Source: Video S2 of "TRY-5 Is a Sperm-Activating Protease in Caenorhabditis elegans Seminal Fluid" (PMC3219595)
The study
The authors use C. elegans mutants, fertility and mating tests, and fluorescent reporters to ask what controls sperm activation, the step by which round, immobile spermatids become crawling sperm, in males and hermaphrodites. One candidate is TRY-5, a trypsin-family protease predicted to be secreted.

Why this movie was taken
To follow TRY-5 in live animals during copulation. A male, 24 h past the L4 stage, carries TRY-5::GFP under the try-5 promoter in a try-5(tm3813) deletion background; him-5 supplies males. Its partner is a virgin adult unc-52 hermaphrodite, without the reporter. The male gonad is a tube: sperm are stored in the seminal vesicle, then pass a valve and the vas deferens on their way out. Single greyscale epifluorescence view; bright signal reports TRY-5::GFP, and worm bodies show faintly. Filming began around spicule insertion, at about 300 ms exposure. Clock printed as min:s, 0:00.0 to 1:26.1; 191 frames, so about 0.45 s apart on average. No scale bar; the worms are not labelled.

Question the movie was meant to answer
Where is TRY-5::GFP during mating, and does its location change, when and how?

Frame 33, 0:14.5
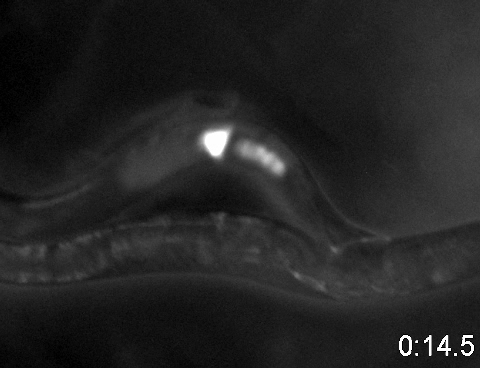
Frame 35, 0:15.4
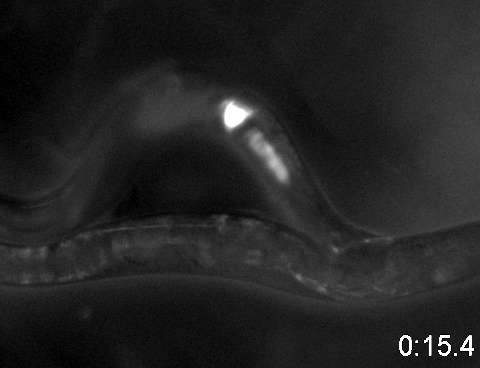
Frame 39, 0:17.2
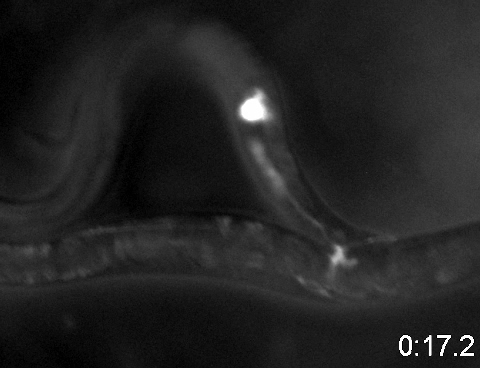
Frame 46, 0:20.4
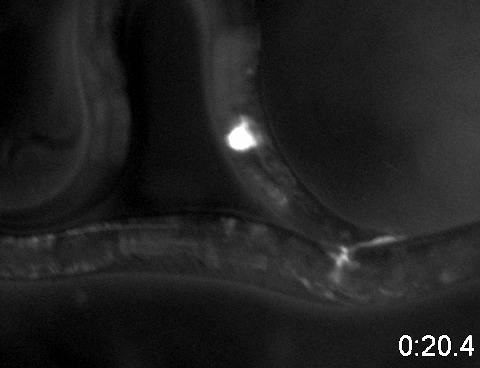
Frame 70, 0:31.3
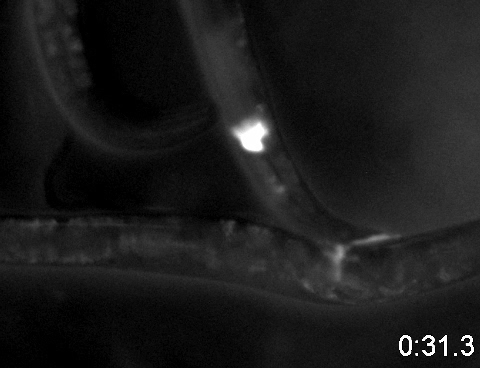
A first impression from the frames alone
Two TRY-5 stores in one male are emptied in separate pulses about 17 s apart, with the store nearer the tail first. Seen: the vas deferens row empties from about 0:15.9 to 0:20.4 while the valve mass stays saturated. The valve store leaves as a bolus only from about 0:33. Both belong to one gonad in one mating, so one global secretion trigger or one squeeze does not easily explain the long pause. Inference: the two regions have separate triggers, or one trigger acts with very different delays. The first pulse could prime the duct or uterus before sperm arrive.

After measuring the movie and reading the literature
Male worms release seminal protein in two pulses
In the one worm mating filmed here, a glowing seminal-fluid protein leaves the store nearer the tail first, pauses for roughly 10 seconds, and then leaves the larger store beside the sperm valve; the original paper already reported this sequence in five complete matings.

What could not be tested comes first. There is one mating in one movie; the only other movie shows isolated sperm. Nothing here tests what triggers either release, or whether the first prepares the female tract.

What is seen is clear. The male carries the glowing protease TRY-5 in a bright mass at the valve that holds back sperm and in a dimmer row nearer the tail, identified by the paper as cuboidal vas deferens cells. The row is broadly steady until frame 35. At frame 36 (0:15.9) a thin line runs from it to the partner's vulva, and by frame 44 (0:19.4) it has lost about two thirds of its brightness while vulval signal rises about fourfold. The row loses about 44,000 units and the vulva gains about 23,000, so the row alone can supply the first pulse. A dark gap separates row and valve until about 0:31. The valve store bulges from about 0:30.4-0:31.7, and its bolus reaches the uterus by 0:39.

Start to start is about 14.5-16 s, a little less than the 17 s claimed. The quiet time is about 11-12 s, but vulval signal creeps up by 20% until about frame 51, so the strictly quiet time may be nearer 8 s. The valve core is saturated. Its halo does not fall during the first pulse and does fall when the valve empties, but it rises in between, so focus or shape also changed; a small early leak remains possible. Bleaching is too slow to explain the first pulse.

The source paper reports this finding: vas deferens release, brief pause, valve release, then sperm, in five of five complete matings, with five partial ones consistent. Figure 6 uses stills of this movie and labels the pause between the two pools; Figure 7 does not address timing. A commentary and a 2014 study repeat it.

The interpretation is only partly supported. Separate sources and stages are shown for this male. Independent triggers are not: one signal with two delays fits equally well. The 2014 study found valve calcium rising within about 1.8 s of insertion but opening at 6.9 s, and sperm leave at 14.4 s in another. I infer that the second pulse accompanies valve opening. Only the measured delay, the mass balance and the partial leak check are added here; the biology was already published.

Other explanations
1. One squeeze driving both stores together: for, fluid in a single tube; against, row loss exceeds vulva gain and the gap stays dark for over 10 s. About 3%.
2. Artefact of bleaching, focus or the body bend at f31-40: for, background fades, the male bends, and halo and valve area rise in pulse 1; against, a visible line and vulva gain coincide with the row loss and the paper reports the order in 5 of 5 matings. About 2%.
3. Valve store leaking in pulse 1, hidden by saturation: for, clipped core, and vulva signal creeping up after the row is empty (f43-51); against, no bright bridge and no halo fall. Small leak about 12%, major about 3%.
4. Valve cells secrete early into a closed pocket and only opening is late: not excluded, about 25%; the early valve calcium of another study is a resemblance, not a test.
5. One trigger with two delays versus two triggers: undecidable here, about 50:50.
6. First pulse primes duct or uterus: no evidence for or against.

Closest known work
Nearest: PMC3219595 (opened; source). Same movie, pools, order and pause. Left over as new: only the numbers (delay about 14.5-16 s, mass balance, partial check for valve leakage).
PMC3219610 (opened; commentary): TRY-5 ejaculated 'in a reproducible pattern of spurts from distinct regions of the somatic gonad'; notes sequential emptying of sexual glands in other animals.
PMC4103683 (opened in part): cites the two-stage TRY-5 release; valve calcium from Ptry-5 G-CaMP peaks at about 1.8 s, opening at 6.9 s (n=7); cutting spicule tips reduces opening. Differs: no TRY-5 release measured, and no separate vas deferens calcium in the passages read.
PMC1564418 (opened in part): sperm initiation 14.4 s (n=33); unc-18 needed in neurons for initiation and in the gonad for continued transfer. Differs: no seminal protein imaged.
PMC12669617 (opened in part): seminal-vesicle protein SFP-1; no two-pulse timing in the passages read.

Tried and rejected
Early valve discharge: sought in clipped area and unsaturated flux, a valve-row bridge and the lateral/upstream halo. None falls or bridges in pulse 1; the same measures change when the valve empties (bridge at f71-72; halo p25 to 25-35 from f73), but saturation and the anchor change limit them. The halo median rises again to 60-76 at f97-100, so only its 25th percentile was used. Mass balance does not require valve material in pulse 1 but cannot exclude it, and half of the row loss is not recovered at the vulva (thin, spread or out-of-focus signal). Bleaching, focus and repeated frames rejected as causes. Searches 12-15, 22 and 23 returned no separate paper measuring pulsed TRY-5 release.

